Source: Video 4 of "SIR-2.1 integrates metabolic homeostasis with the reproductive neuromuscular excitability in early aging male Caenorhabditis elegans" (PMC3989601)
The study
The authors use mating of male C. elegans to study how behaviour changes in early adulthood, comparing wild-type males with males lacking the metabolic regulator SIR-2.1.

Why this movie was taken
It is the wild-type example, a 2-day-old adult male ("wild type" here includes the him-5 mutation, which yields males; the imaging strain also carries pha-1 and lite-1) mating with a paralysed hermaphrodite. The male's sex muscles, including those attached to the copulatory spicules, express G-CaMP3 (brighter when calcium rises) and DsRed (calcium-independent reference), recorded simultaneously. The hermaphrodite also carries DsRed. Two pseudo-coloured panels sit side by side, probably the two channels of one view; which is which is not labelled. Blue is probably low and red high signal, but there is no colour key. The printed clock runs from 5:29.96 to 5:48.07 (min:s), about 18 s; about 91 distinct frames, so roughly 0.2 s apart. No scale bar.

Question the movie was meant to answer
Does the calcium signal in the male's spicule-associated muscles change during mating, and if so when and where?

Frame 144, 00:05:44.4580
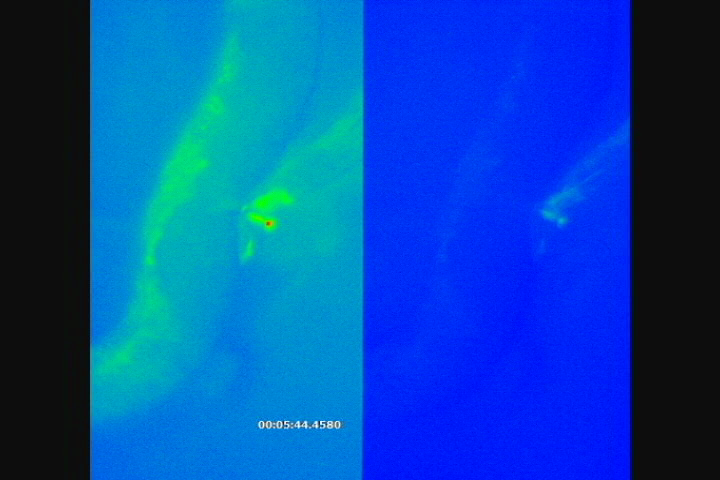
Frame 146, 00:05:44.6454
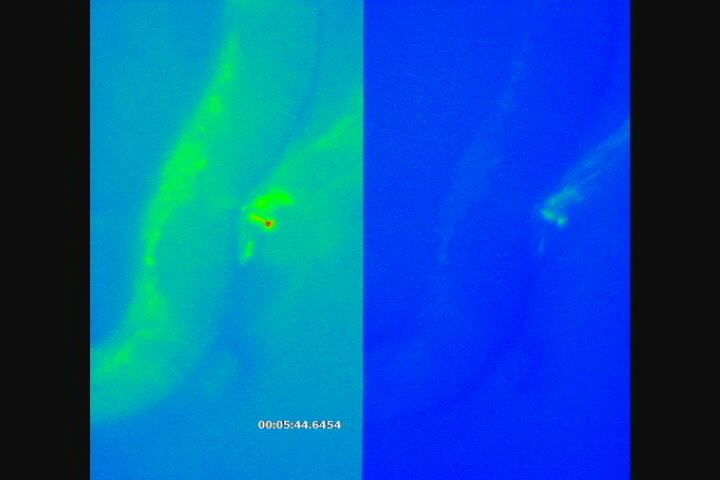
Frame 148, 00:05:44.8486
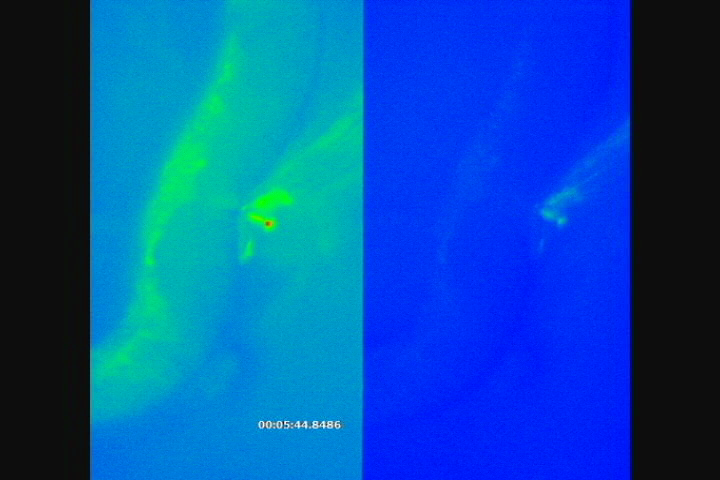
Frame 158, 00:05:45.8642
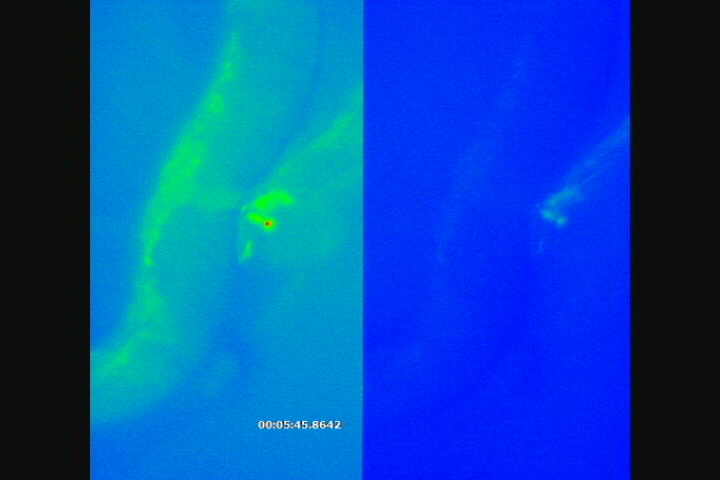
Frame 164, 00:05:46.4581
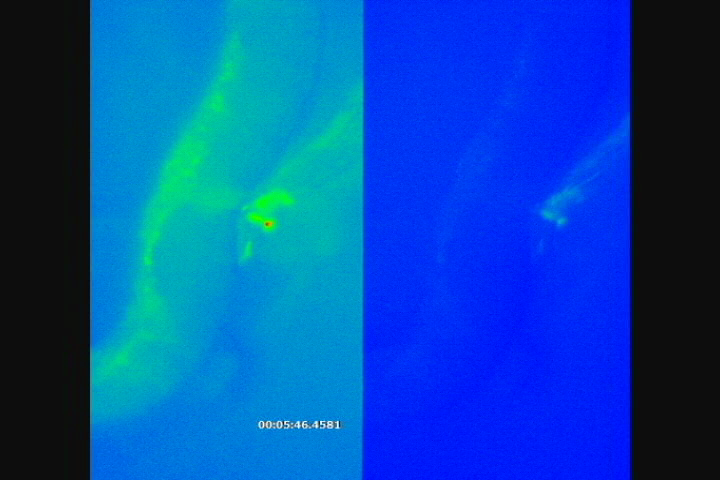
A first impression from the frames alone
A signal spreads inward from the contact site and fills a broad patch, probably ejaculate entering the uterus. Seen: no patch is present through about 5:43.8. A faint streak at the band's tip appears by 5:44.46, lengthens toward the gut by 5:44.85–5:45.46, then broadens and strengthens to the end. It is strong only in the putative G-CaMP3 panel, while the male muscles keep their position. Established: earlier work from this laboratory reports sperm autofluorescence and uterine arrival about 15–20 s after insertion. Inference: seminal fluid and/or sperm are entering, about 13 s after the calcium surge if that surge marks insertion. The background mentions only muscle calcium, so the movie may time transfer internally. Filling without a visible thrust suggests flow past a held spicule. Vulval or uterine tissue moving into focus, or a hermaphrodite response, remains possible.

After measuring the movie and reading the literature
Sperm or seminal fluid seen entering the mate
In one mating, about 11–13 seconds after the male worm's spicule muscles light up with calcium, a faint green glow starts at the mating contact point and spreads into his partner, very probably the ejaculate arriving, an event the authors already mark as "sperm release" in their plots.

What the glow is made of cannot be tested here: no movie has labelled sperm or fluid, and the finding is one event in one mating.

When a C. elegans male has pushed his spicules through the vulva, sperm leave the seminal vesicle and drain into the uterus many seconds later. Video 4 was shown for his muscle calcium, but its last four seconds also appear to contain the delivery.

The patch is real. After correcting whole-field jumps, tissue between contact point and gut brightens by about 15–17 units against a pre-event scatter below 1 and control drift of at most 4.5; subtracting body alone gives +18.4. It starts as a thin streak near 44.1–44.3 s and arrives later farther in: 44.86 s midway, 45.46 s further, and marginally at 47.06 s beside the gut. Gut sharpness is unchanged, while the same measure halves in the real defocus near frame 21. The male's bright spot stays still. The red panel gains only 1.4–2.3 units, where gut contrast is 14, so the signal is much greener than gut, with a faint red rise not excluded. One measurement goes the other way: the area was brighter in the first five seconds (+14 to +15 over body) than just before the event (+8.5), though the final +26.9 exceeds every earlier epoch.

Ejaculate is the most economical explanation. The muscle signal rises at 31.0–31.4 s and peaks near 33 s, so entry follows by 11–13 s if that surge marks insertion, which is inference. Published times are 17.2 ± 6.5 s and 15–20 s, so this is early but compatible. The wild-type bright-field movie fills at the same place. The sir-2.1(0) fluorescence movie shows no change, though a patch of similar proportion should have been detectable. Video 3 shows no filling; Video 2 could not be measured. Only 11% of 2-day-old sir-2.1(0) males ejaculate, against 68% of wild type (Figure 2C).

The authors know the event. Figure 3A labels "Sperm transferring" and marks "sperm release" in five of five wild-type traces. The patch itself is not described. The nearest paper, from the same laboratory, states that sperm are autofluorescent and that this was used to determine entry into the vulva (PMC4103683). Labelled seminal fluid has also been filmed entering the uterus (PMC3219595).

The first reader was therefore right about the pixels and very probably about the meaning, but the result is ordinary. What is left is the shape and pace of one filling.

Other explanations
Focus shift or tissue moving into view (about 4%). For: the area was brighter early in the movie. Against: gut sharpness flat, displacement about 2 pixels, rise ordered in space; frames 19–25, truly defocused, give only +14.7 against +13.9 before.
Global illumination or display jump (under 1% as sole cause). For: jumps at frames 146 and 166 fall inside the event. Against: the patch starts before them and persists relative to body.
Hermaphrodite calcium or fluorescence response (about 2%). Against: her listed transgenes carry DsRed and no G-CaMP.
Spicule autofluorescence from a further thrust, or male muscle light (about 3%). For: the first streak is thin. Against: hot spot still, patch broad.
Sperm versus seminal fluid is left open: in PMC3219595 a seminal-fluid pool passes immediately before sperm.

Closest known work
Nearest: PMC4103683 (LeBoeuf 2014, same laboratory; opened): same G-CaMP promoter and muscles, sperm detected in the uterus after about 15–20 s, sperm and spicule autofluorescence used to determine entry. Left as new: only the tracked inward advance of the signal, not found in the passages read.
PMC1564418 (Schindelman 2006; opened): release 17.2 ± 6.5 s after insertion; the 11–13 s here is at the early end but within one SD.
PMC3219595 (opened): TRY-5::GFP seminal fluid filmed moving into the hermaphrodite, a second pool just before sperm, then dispersing through the uterus; labelled fluid, not intrinsic signal.
PMC5295609 (opened): calcium in sex muscle and gut during insertion and sperm release.
PMC3499252 (opened by word search, no mention of autofluorescence).

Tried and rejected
Raw box intensities: rejected because of whole-field jumps and drift. First kymograph path ran slightly below the patch centre; a check maps and boxes are relied on. A first Video 1 measurement failed on image format, redone in a check. Video 2 could not be measured because both worms shift and change shape. A possible second dose at 46.66 s is the whole-field jump. No scale bar, so no speed in micrometres.

